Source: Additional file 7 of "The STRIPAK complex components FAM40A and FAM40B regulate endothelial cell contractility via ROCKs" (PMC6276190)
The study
The authors use siRNA to deplete FAM40A, FAM40B or CCM3, components of the STRIPAK protein complex, in cultured human umbilical vein endothelial cells (HUVECs), and examine the actin cytoskeleton, cell-cell junctions, permeability and behaviour in an in vitro angiogenic loop formation assay on Matrigel.

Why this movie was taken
It is one of a set of six covering control, FAM40A and FAM40B siRNA, each with or without the ROCK inhibitor Y-27632 ("Y"; 10 µM in the assay). Here the cells received FAM40B siRNA (which of the two siRNAs is not stated) 48 h before being seeded onto a layer of polymerised Matrigel with the inhibitor. Single panel, phase contrast, no fluorescent marker; 4× or 10× objective (which one is not stated), no scale bar. Filming began 1 h after seeding, at 37 °C and 5% CO2, one frame every 30 min for about 24 h (47 frames).

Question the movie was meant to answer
How do FAM40B-depleted endothelial cells behave and arrange themselves on Matrigel over a day when ROCK is inhibited?

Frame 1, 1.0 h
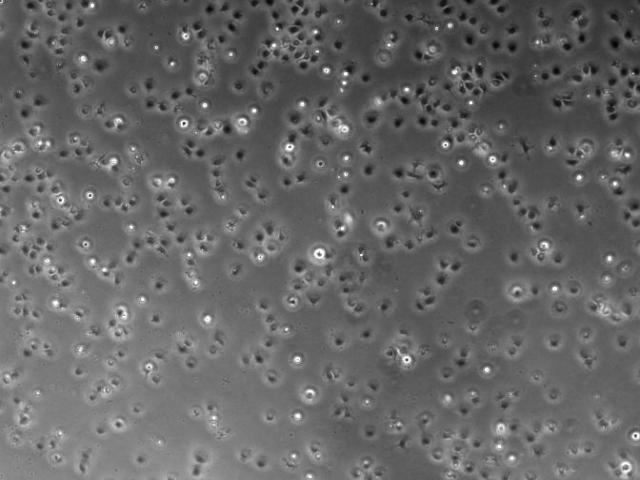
Human umbilical vein endothelial cells have just been placed on Matrigel, a soft, laminin-rich basement membrane gel. On this kind of gel, endothelial cells normally attach through integrins, extend actin-driven protrusions, pull on the matrix and each other with actomyosin, and link into cords enclosing open loops. ROCK supports the pulling by raising myosin light chain phosphorylation, so Y-27632 should lower contractility and often lets cells extend long processes. FAM40B belongs to STRIPAK, a phosphatase-kinase scaffold that also contains CCM3; in other work, loss of CCM proteins raises RhoA/ROCK signalling. The experiment asks how cells short of FAM40B organise when ROCK is inhibited. Phase contrast cannot show the knockdown or myosin activity, only their consequences.

At 1 h the cells are attaching but not yet a network. Most are compact, single or in small groups and short chains, probably reflecting where they landed plus early contacts. The darker, angular cells, some with short points, have probably adhered and begun to spread, while bright, round, haloed cells are probably loosely attached, dying or above the focal plane. Cells are more crowded at one edge of the field, which could favour earlier connections there. No cords or closed loops exist yet.

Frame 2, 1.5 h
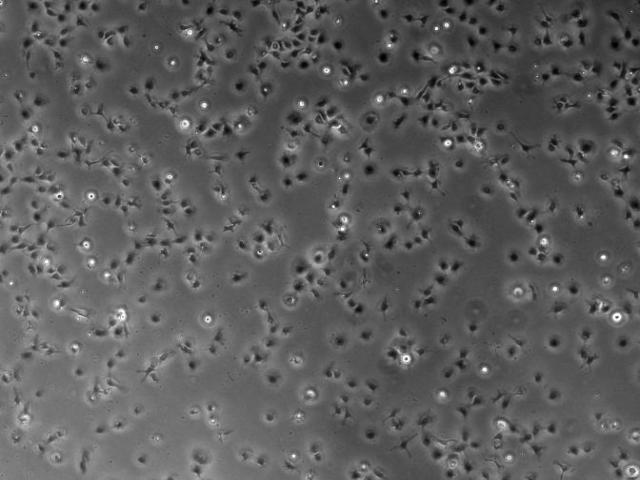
The cells are now breaking their rounded symmetry and reaching across the gel. Within half an hour many compact cells have become spindle-shaped or star-shaped with one or more thin processes, and some now bridge gaps to neighbours, as where a short row of cells has stretched into a slender chain toward the group beside it. Most cell bodies remain close to where they landed, so early links come mainly from protrusion and elongation, with little hauling together of cells.

Integrin adhesion to laminin probably drives actin assembly at these tips, and low ROCK activity probably lets processes extend against less cortical tension. Untreated HUVECs also sprout on Matrigel, so this movie alone cannot credit the inhibitor or FAM40B loss. Fewer cells are bright and haloed, consistent with continued settling and spreading, though many dark, round cells have yet to polarise. The chains are short and gappy, and no stable network has formed.

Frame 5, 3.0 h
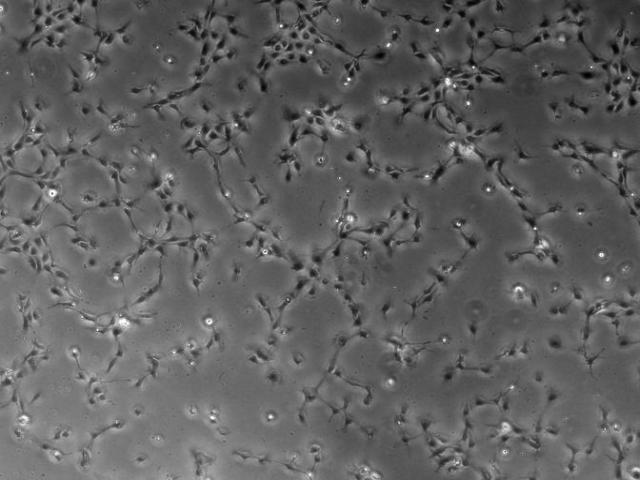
The endothelial cells are now joining their short chains into a branched network. Much of the linking appears between 2 and 2.5 h, and by 3 h cords meet at multicellular nodes, with the first small loops closed or nearly closed where cells were crowded on the left. Near the centre, a loose group has become a hub with cords radiating from it. Single elongated cells span many gaps, while neighbours line up along these bridges and the spaces between become emptier.

Cell bodies are therefore now moving as well as extending. Cells probably follow contacts and tension-aligned matrix, while adhesion molecules such as VE-cadherin stabilise the links. Assembly despite Y-27632 suggests that Rac/Cdc42-driven protrusion plus residual myosin activity, perhaps through MLCK or MRCK, is enough, though inhibition may be incomplete. One dense group remains a cobblestone-like patch, and sparse areas hold only disconnected chains, so local density probably limits linking.

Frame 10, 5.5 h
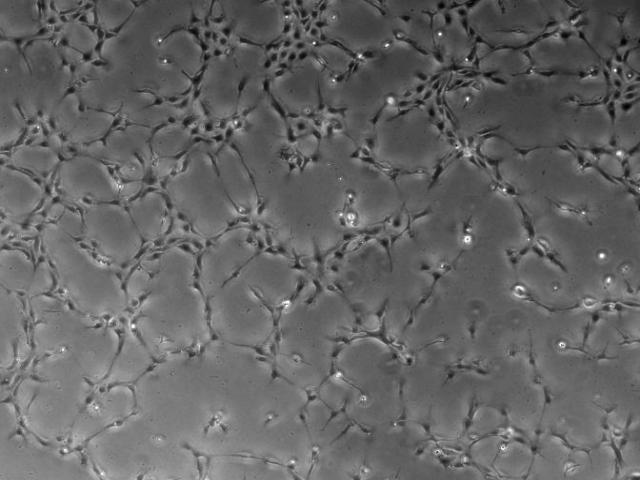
The endothelial cells are now closing their branched chains into a network of polygonal loops, most completely on the crowded left, where cords meet at multicellular nodes around cleared gel. Most new links form by about 4.5 h; afterwards the cells mainly refine them. On the sparser right, separate cells line up into a continuous chain by 4 h, which then becomes a slender, smooth strand. Elongation, end-to-end alignment and recruitment of neighbours probably all contribute, and the straight spans suggest that some tension remains despite Y-27632.

Linking is selective and reversible. In the lower right, one short row reaches toward its neighbours, then separates and gathers into an isolated cluster by 4.5 h, probably because cohesion within the group outweighs a weak bridge. The central hub also loosens as its cells redistribute, so early nodes are not fixed. The cobblestone patch persists between cords, so cells there have not been drawn fully into the network.

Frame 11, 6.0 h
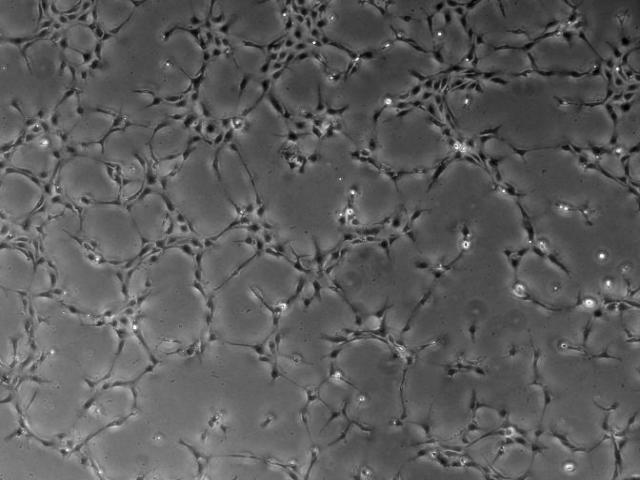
The endothelial cells are still closing loops, now mostly by adding single bridges to an otherwise stable network. Near the centre-left, a slender process that had stopped short of the neighbouring cord now reaches it, splitting off a new enclosed space. Below the lower central node, a broken row of cells becomes a thin, continuous strand. Its straightness suggests some tension despite Y-27632, probably from residual myosin activity, though process extension alone could also span the gap.

The lower edge of the cobblestone patch appears less tightly packed, and cells beside it now line up toward the node below. This modifies the earlier picture of a patch left out of the network: its margin can probably supply cells to cords.

The isolated lower-right cluster stays unconnected. Nearby, one haloed cell in a chain becomes compact and round, and the chain looks thinner beside it; it may be detaching, dying or dividing.

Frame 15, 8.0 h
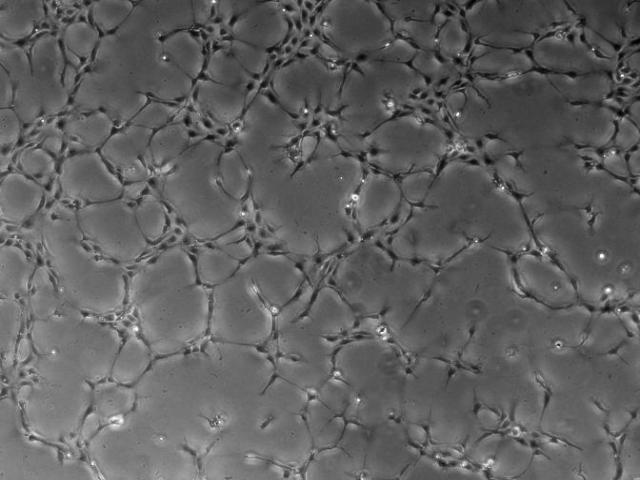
The endothelial cells are now remodelling their network, gaining and losing links over the same two hours. Near the centre, cells extend across the remaining gaps and line up by about 7.5 h, enclosing a new loop. To its lower right, a cell stretches out from the central group and joins a nearby chain by 7–7.5 h. On the right, a round, haloed cell flattens into the wall of a loop that closes, so rounding was reversible there.

Sparse bridges fail instead. The slender strand below the lower central node thins and is gone by 8 h, so the continuity I noted at 6 h was temporary. The chain above that node also lets go, leaving a tapered free end, probably because too few cells shared the load or adhesion at the tip was weak. Residual tension or active process retraction could each explain this.

The isolated cluster now sends processes toward the lower node and a lone neighbour, so its separation may not be final.

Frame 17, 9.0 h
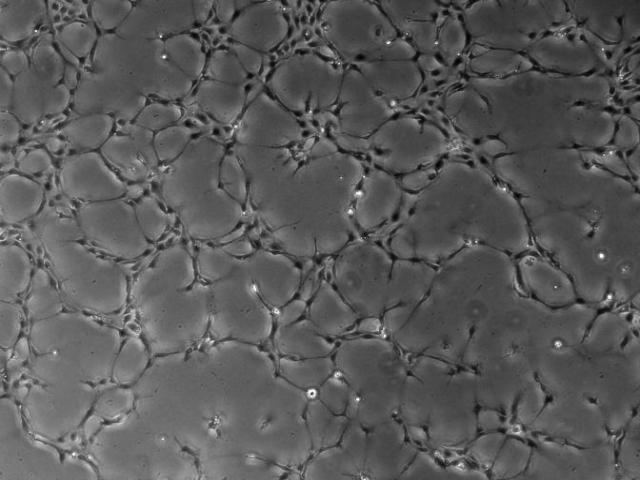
The endothelial cells continue to trade weak links for new ones, while most multi-cell cords hold. In the lower right, the cluster that gathered apart at 4.5 h is now tied to the lower central node: the thin process it sent out at 8 h is a thicker bridge by 8.5 h and still holds at 9 h, so its separation is over. On the right, the central chain reaches the oval loop by 8.5 h, and by 9 h the bridge is a taut-looking strand that closes off the large space between them. The free-ended process below that chain also lengthens almost to the lower central node. These gains probably reflect actin-driven extension followed by adhesion to a neighbour.

On the centre-left, a vertical cord between two loops is intact at 8.5 h but has largely parted by 9 h, leaving cell bodies gathered at either end and the loops nearly merged. Failure within half an hour fits release of residual tension despite Y-27632, though weakened junctions or active withdrawal could also explain it.

A second group nearer the lower edge encloses a small loop of its own. To its left, one cell at a small node has rounded up while its strands remain; it may be dividing or losing adhesion.

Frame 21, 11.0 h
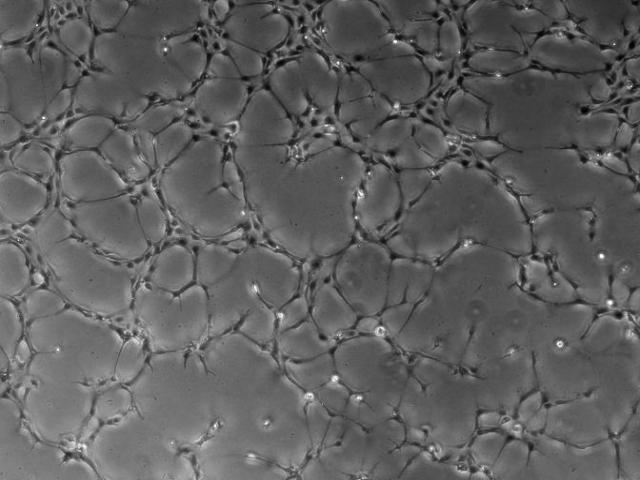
The endothelial cells keep rewiring the network, adding loops at some edges while others open, with no overall collapse. On the lower left, a free-ended branch curves across to the neighbouring cord and encloses a small loop by about 10.5 h. Near the centre, one side of a narrow loop has let go by 11 h, leaving a cell with loose processes. Individual strands therefore remain weak even as the thicker cords persist.

On the right, the wall of the oval loop thins by 9.5 h, a long cell spans it by 10 h, and cells then bunch along its upper part. This repair probably combines crawling with protrusion. A neighbouring cord also sprouts at 10.5 h and bridges to a previously separate cell by 11 h; that cell rounded briefly at 10 h, perhaps to divide.

The group nearest the lower right edge is recruiting its surroundings: it links sideways to the next group by 9.5 h, takes in a nearby cell by about 10 h and reaches another by 11 h. One long outward process from it is still unattached, which suggests that extension can proceed without cell-to-cell pulling, as low ROCK activity would permit. The cluster above it stays bridged to the lower central node.

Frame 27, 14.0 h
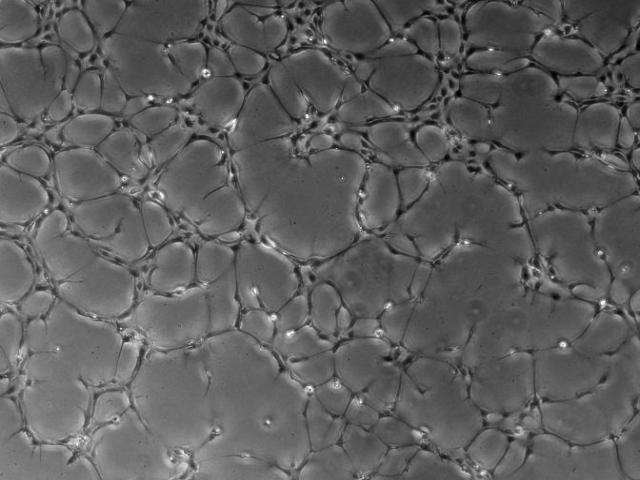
The endothelial cells are consolidating the network, turning gappy rows into continuous strands and filling in the sparse lower right. In the lower left-centre, broken cells line up into one smooth cord by 13.5 h, and a vertical strand then ties it to the loop above. The long, free process of the group near the lower right edge meets a cross-strand by about 12-12.5 h. By 14 h that group and the cluster above it send processes toward each other and nearly or fully join, so sparse areas are delayed, not excluded. Long protrusions that survive until they find a partner probably make this possible, fitting low ROCK activity.

On the far right, cells bridge the remaining gap in one cord by 12 h, and a branch hanging from it extends downward to close a new loop. Nearby, the oval loop collapses into a knot of cells by about 12.5 h, and its bridge to the central chain is gone by 14 h. Higher up, a thin span in the upper-right cord parts at 14 h. Cohesion and residual tension probably draw the knot together despite Y-27632, though active crawling could contribute.

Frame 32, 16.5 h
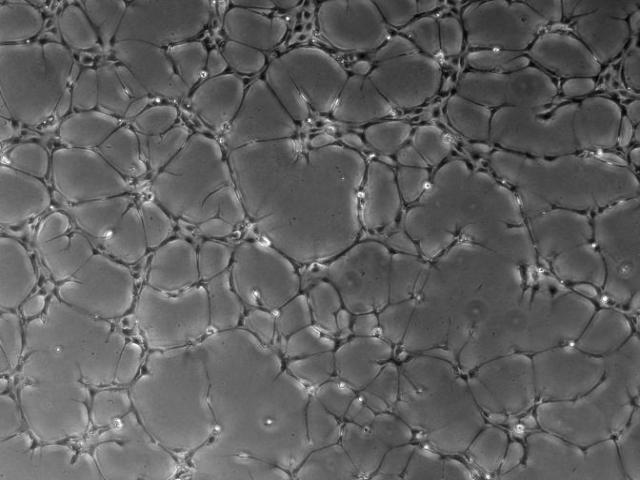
The endothelial cells keep the main network in place while turning tentative processes into continuous links. In the upper right, the cord that had parted at 14 h is rejoined by about 14.5-15 h, separating the space above from the one below. From the cluster above the large central loop, a thin process becomes a continuous bridge to the cord on its left by about 15-15.5 h, cutting off the upper part of that loop. In the lower left-centre, a barely visible strand thickens into a cord, and a cell lying free in the large open space below lengthens until its chain nearly or fully spans the gap. Early contact is probably followed by junction formation and recruitment of cytoplasm or cells along the strand. The two lower-right groups are now joined to each other and to their neighbours by continuous cords.

Extension does not guarantee connection. Inside the loop left of centre, a long, curved process persists without a clear partner, while a branched cell farther left reaches outward and then becomes compact and bright by 16.5 h, perhaps detaching, dying or dividing. The collapsed knot on the right still bears downward, unattached spikes. Free processes fit low ROCK activity but are not specific to it: control-siRNA cells filmed without the inhibitor also keep some for hours.

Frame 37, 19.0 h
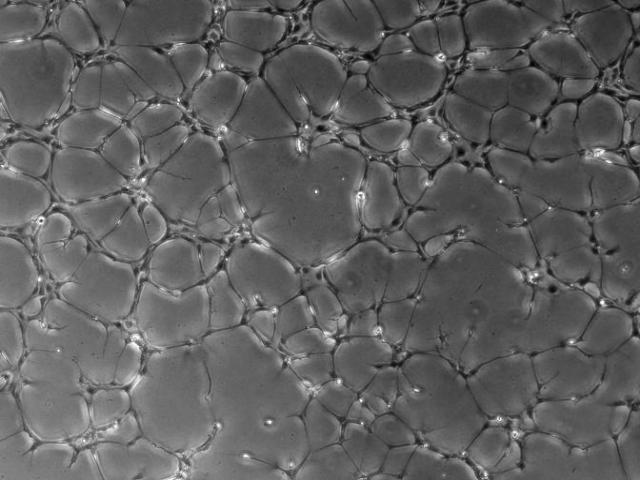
The endothelial cells are refining an established network: they tie late processes into it while small loops shrink and weak strands thin. Left of centre, the long curved process gains a partner at about 18.5-19 h, when an arm of a three-pronged cell on the cord below meets it and its own tip nears that cord, enclosing small spaces. In the upper right, the blunt, free-ended branch also joins its neighbours by 19 h, dividing one large space into smaller loops. Right of centre, a slender arched link between a small oval loop and the compact knot becomes visible at about 17 h and is clearer by 19 h, closing the top of the large opening below it. These gains probably reflect sustained actin-driven search followed by junction formation.

Just below the curved process, a small loop narrows steadily as its bounding cords approach each other. Cohesion and residual tension despite Y-27632 probably draw them together, though crawling could contribute. The knot on the right loses most of its downward spikes and becomes more compact, so free processes can also be withdrawn. In the large lower-left space, the chain that spanned the gap from about 16.5 to 18.5 h thins just above its lower cell at 19 h but still shows a faint connection.

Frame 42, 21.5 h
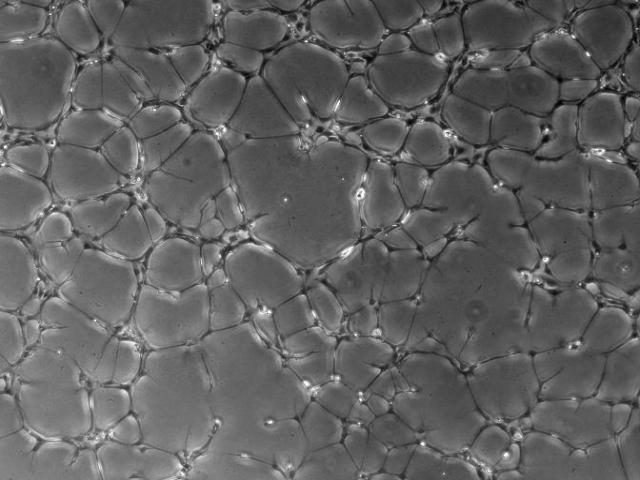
The endothelial cells keep the main cords and adjust the details, adding a few spans while others weaken; the number of enclosed loops hardly changes. Right of centre, the small oval loop narrows but stays open, and the arched link from it to the compact knot holds, strongest at about 20-20.5 h and fainter by 21.5 h. A thin link can therefore survive for hours, and its fading may reflect thinning under residual tension or material moving out of it.

Beside the large central loop, cells in a neighbouring wall regroup between about 19.5 and 20.5 h, turning a thick, bent stretch into straighter strands around a small triangular space. Local crawling and cohesion probably reshape the wall without breaking it.

Protrusion continues. In a lower-left loop, a free process reaches the row of cells below by about 20-20.5 h, and in the large opening beside it a compact, isolated cell is joined to the adjacent cord by a slender process. In that same opening, the chain weakened earlier largely parts above its lower cell by 21-21.5 h. Below the right-centre opening, a star-shaped cell pulls in most of its spikes but keeps two attached to the cord, enclosing a small gap. Some processes become links, and others are withdrawn.

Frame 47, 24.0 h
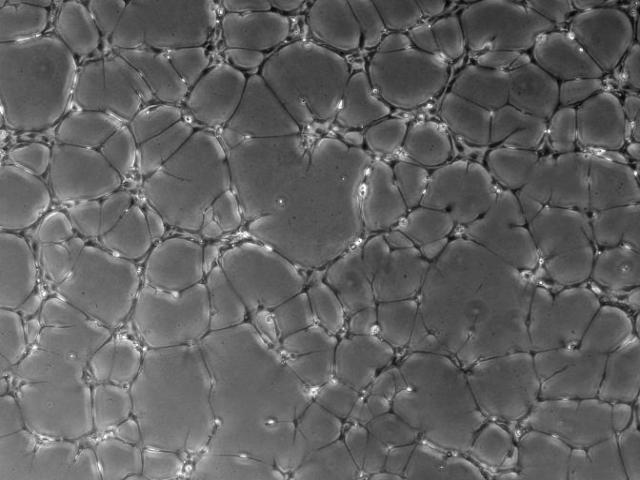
The endothelial cells keep their main cords to the end of the movie and use free processes to subdivide or repair some openings. Right of centre, the small oval loop sends a process to the branch above it, closing a new small loop by about 23 h, while the arched link on its other side persists to 24 h and regains contrast. In the lower left, a process that had been swinging free between two rows settles on a neighbouring node by about 23.5 h and is then a stout cord. At the upper edge, a process now crosses a loop, and in the upper right the blunt branch again bridges to the cord below. In the large lower-left opening, the parted chain reaches its lower cell again by about 22-23 h, so that failure was reversible. Sustained actin-driven protrusion, then adhesion, probably explains these gains.

Other processes stay partnerless, including a forked one in a left-hand loop. Some cord cells round up, one for about half an hour and another for an hour or more, consistent with blebbing, division or partial detachment.

With ROCK inhibited, FAM40B-depleted cells therefore sustain a dynamic, multi-loop network at 24 h. Separating the two treatments' effects requires comparison across the companion movies.

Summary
HUVECs build this network by adhering to Matrigel, extending processes, joining neighbours and redistributing along the links; junction adhesion and residual actomyosin tension probably hold it together. At 1 h the cells were mostly compact and separate. They elongated by 1.5 h, formed branched chains with the first small loops by about 3 h, and enclosed many polygonal loops by 5.5 h, first on the left where they were fairly crowded; the densest patch, at the upper edge, stayed a cobblestone.

From 6 to 11 h the cells made and lost strands simultaneously: multi-cell cords mostly held, while thin bridges often failed. A lower-right cluster that had gathered apart at 4.5 h was bridged to the network by 8.5 h. Between about 11 and 16.5 h cells filled in the remaining sparse areas, and cords became smoother and more continuous. From 16.5 to 24 h the main framework persisted while some small loops narrowed, a weak chain parted and rejoined, and late processes divided openings. The network never collapsed overall. Continued protrusion fits low ROCK activity, and straight spans and shrinking loops suggest that some tension remained, but neither was measured.

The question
FAM40B-depleted cells treated with Y-27632 elongate, connect and sustain a multi-loop network for a day, continually remodelling it with long processes. The movie answers this descriptive question clearly for this field: 1.0 h shows separate cells, 5.5 h the early loops, 9.0 h a network still with gaps, 16.5 h broad connection and 24.0 h persistence.

What the treatments do needs the companion movies. In the FAM40B siRNA movie without inhibitor, cells end at 24 h in thick, clumped cords with few closed loops and wide bare spaces, whereas control siRNA cells end in a multi-loop network with or without inhibitor. The present field resembles the controls more, which fits ROCK inhibition restoring looping to FAM40B-depleted cells. This is one field per condition, and the untreated FAM40B field starts with more bright, haloed, probably poorly attached cells, so attachment or seeding could contribute. Knockdown and ROCK activity are not visible here.

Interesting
1. The cobblestone patch at the upper edge, dense at 5.5 h, shrinks by 16.5 h and is largely replaced by cords and a node at 24 h; countable cell bodies there fall from about 24 to about 13. Crowded cells may be a reserve for the network. The shrinkage is clear, but export versus death or compaction is uncertain. Tracking labelled nuclei with a death reporter would test this.

2. Free processes persist for hours, and some later find partners while others withdraw. Slow retraction under low ROCK activity could widen the search for neighbours, but control siRNA cells without inhibitor also keep free processes for hours. Persistence is clear, a special role for the inhibitor is not. Compare process lifetimes across all six conditions, and add inhibitor washout with live actin imaging.

3. Thin strands often fail, and some re-form, while thicker cords usually survive; yet one slender arched link lasts from about 17 h to the end. The large central loop stays open from 9 to 24 h, although a bridge cuts off its upper part at about 15 h. Shared load or junction number may set strand survival. I am moderately confident of the pattern, not the mechanism. Laser-cut strands of different thickness, measuring recoil with labelled VE-cadherin.

